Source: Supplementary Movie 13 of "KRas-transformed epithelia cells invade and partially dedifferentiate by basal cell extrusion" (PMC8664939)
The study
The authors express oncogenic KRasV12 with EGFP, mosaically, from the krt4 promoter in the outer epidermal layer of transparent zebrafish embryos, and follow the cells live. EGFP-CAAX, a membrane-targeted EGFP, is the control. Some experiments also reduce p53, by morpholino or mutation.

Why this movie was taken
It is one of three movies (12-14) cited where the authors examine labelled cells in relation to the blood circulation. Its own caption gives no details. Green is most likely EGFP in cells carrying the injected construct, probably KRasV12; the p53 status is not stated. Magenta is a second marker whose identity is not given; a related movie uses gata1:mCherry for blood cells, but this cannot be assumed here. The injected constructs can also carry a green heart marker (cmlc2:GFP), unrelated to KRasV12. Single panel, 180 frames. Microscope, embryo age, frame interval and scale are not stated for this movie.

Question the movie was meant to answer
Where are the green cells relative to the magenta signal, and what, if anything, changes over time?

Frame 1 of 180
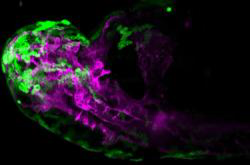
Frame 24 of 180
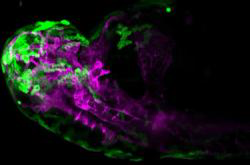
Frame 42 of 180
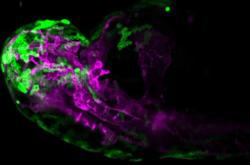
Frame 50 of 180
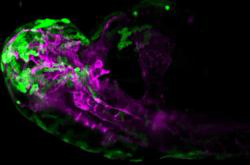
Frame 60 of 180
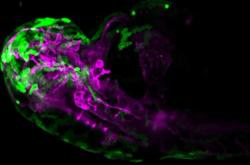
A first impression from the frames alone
Fast EGFP passages seem to stop when bodies lodge and resume when one leaves, as if a few bodies alternate between circulating and sticking. Seen: brief passages are noted at frames 3, 21, 23, 36, 42 and 43 before a body lodges at 45-46. They continue at 61, 64, 72-75, 81, 84 and 86, when the lodged body elongates as if joined by another. None is noted from 87 to 115. A smaller body then leaves at 116-117, and passages are noted again at 118-120, 123, 124, 129, 131 and 135. A body lodges at the same site at 140, and none is noted afterwards. Inference: perhaps only two or three long-lived EGFP bodies recirculate, re-lodge at one preferred site and are released again, instead of many being shed continuously. The body leaving at 116-117 could be the one crossing the yolk at 118 and 131 and returning at 140. The notes describe these events singly and do not link them. The counts are small, sampling is sparse, and another small body that stayed from 52 to 71 complicates the tally.

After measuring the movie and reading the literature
Cells in blood may alternate sticking and circulating
In one zebrafish embryo, glowing cells or cell fragments (probably KRas-expressing) sweep along the yolk vein toward the heart in bursts, and only 1 of 23 sweeps fell in the two periods when a small body was stuck near a larger one, which fits, but does not prove, a few bodies taking turns circulating and sticking.

What cannot be tested here comes first: whether a released body is the one that later circulates or sticks again, whether another embryo does the same, and whether blood flow changes. There is no blood marker, no stated frame interval and one embryo.

Green bodies in this embryo do two things. Some stay for tens of frames at the yolk edge or in the gap before the head; others appear for a single frame along a route from the yolk field over the edge to that gap. The file list names the magenta kdrl:mCherry, a vessel marker, and describes a stuck cell. That the route is the yolk vein leading to the heart is my anatomical inference. Rows of dots at 118 and 131 fit a moving body caught in successive planes.

The first reader's timing mostly holds. I count 6 passages in 1-45, 9 in 46-86, 1 in 87-115, 7 in 116-139 and none in 140-180. The claim of none in 87-115 is wrong: frame 112 has one. Real passages pasted into quiet frames were recovered in 9 of 10 cases; only the faintest was missed.

A small body joins the large lodged one at 86-87, separates at 104, is gone at 117, and a strong passage follows at 118; a small body lodges there again at 140. Only 1 of 23 passages falls in those 70 frames against 8.9 expected (p=0.017, windows chosen after seeing the data). Taken singly, the first window is not significant (p=0.17) and the second is marginal (p=0.039). Three facts speak against the link: silences occur at 8-20, 24-35 and 44-60 without that pair; the last silence begins at 136, before the body lodges at 140; and another lodged body, from 52 to 71, does not significantly change the rate (p=0.13).

I still slightly favour a small pool of bodies that circulate and stick reversibly (0.5). That the body leaving at 117 returns at 140 is unsupported (0.2): the passing body at 119 is twice as bright as the one lodged at nearly the same pixel, and 112 needs an extra body. Rivals are bodies held or lost outside the field, and obstruction of inflow.

Movie 12 shows a cell leaving and stopping farther along its vessel, Movie 14 lodging and leaving; neither can test the link. The paper reports stuck and circulating cells, but in the text, Figs 2 and 3 and supplements read, no time course of passages. The nearest paper, PMC7411039, tracks circulating and adherent xenografted cells. What is left is a modest timing observation in one embryo.

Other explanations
1. Bodies lodge or are cleared outside the field, or enter in episodes, and coincidence with the site does the rest (0.25). For: silences also occur at 8-20, 24-35 and 44-60 without a pair at the site; the last starts at 136 before lodging at 140; C disappears unexplained. Against: few passages in the pair-lodged frames (1 of 23; 8.9 expected).
2. Lodged bodies partly block or divert inflow (0.15). For: the paper says such cells often impede flow, and Movie 14 shows it. Against: with B lodged alone 7 passages occur in 29 frames (46-51 and 117-139); one passage at 112 with both held. Magenta jitter in the gap is similar up to frame 161 (0.153-0.169), a weak hint against heart arrest.
3. Chance clustering of independent passages (0.08). Overall p=0.003-0.017 but post hoc, first window alone p=0.17.
4. Artefact: bleaching, focus, codec, stitching (0.02). Paste-in control recovers all but the faintest passages; trails lie on the vessel route; static body A stays bright (window means 212-223).

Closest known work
Nearest: PMC7411039 (opened in passages): light-sheet tracking of injected human leukaemia and breast cancer cells in zebrafish; leukaemic cells mostly keep circulating, breast cells adhere. Same: circulating versus sticking in living embryos. Differs: xenografts; no alternation at one site in the passages read. What is left as new: timing of passages against lodging of individual bodies in a native-tissue model, in one embryo.
PMC8664939 (source; opened in passages): reports stuck and circulating cells; no time course of passages.
PMC7677561 (opened in passages): mouse tumour-cell detections vary more than Poisson, explained by shedding and short half-life. Same: bursty counts. Differs: cells not seen lodging and leaving.
PMC11769151 (opened in passages): injected parasites attach in the heart and vessels of larvae. Differs: not tumour cells, no passage counts.
PMC8495265 (opened in passages): injected tumour cells arrest in tail vessels within 2 h. Differs: no release and re-lodging in the passages read.
PMC8636484, PMC8222393: abstract openings only, flow-dependent arrest.

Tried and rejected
Fully automatic rate comparison: not used alone because jitter of lodged bodies is scored as passages. Permutation of the two longest empty runs on automatic calls: p=0.67, 0.096, 0.016 at thresholds 8, 12, 18, threshold-dependent. Brightness to identify bodies: dots in one trail vary about three-fold; the same-place comparison leaned against identity. Summed flux at the site rises from about 1480-1570 to 1800-2100 when D joins, falls to about 1030-1230 after it leaves and reaches about 1700 at 155, but B also changes. Dependence of rate on C: Fisher p=0.13. Recurrent weak hits near (94,55) at 19, 42, 77, 118 lie at the edge of the region and were not counted alone (77 kept for a yolk-field hit). Weak hits at 15 and 34 were left out; adding them does not change the result. Spots at 104 and 158 in the yolk field are as strong in magenta, so rejected. Movies 12 and 14 cannot count passages.

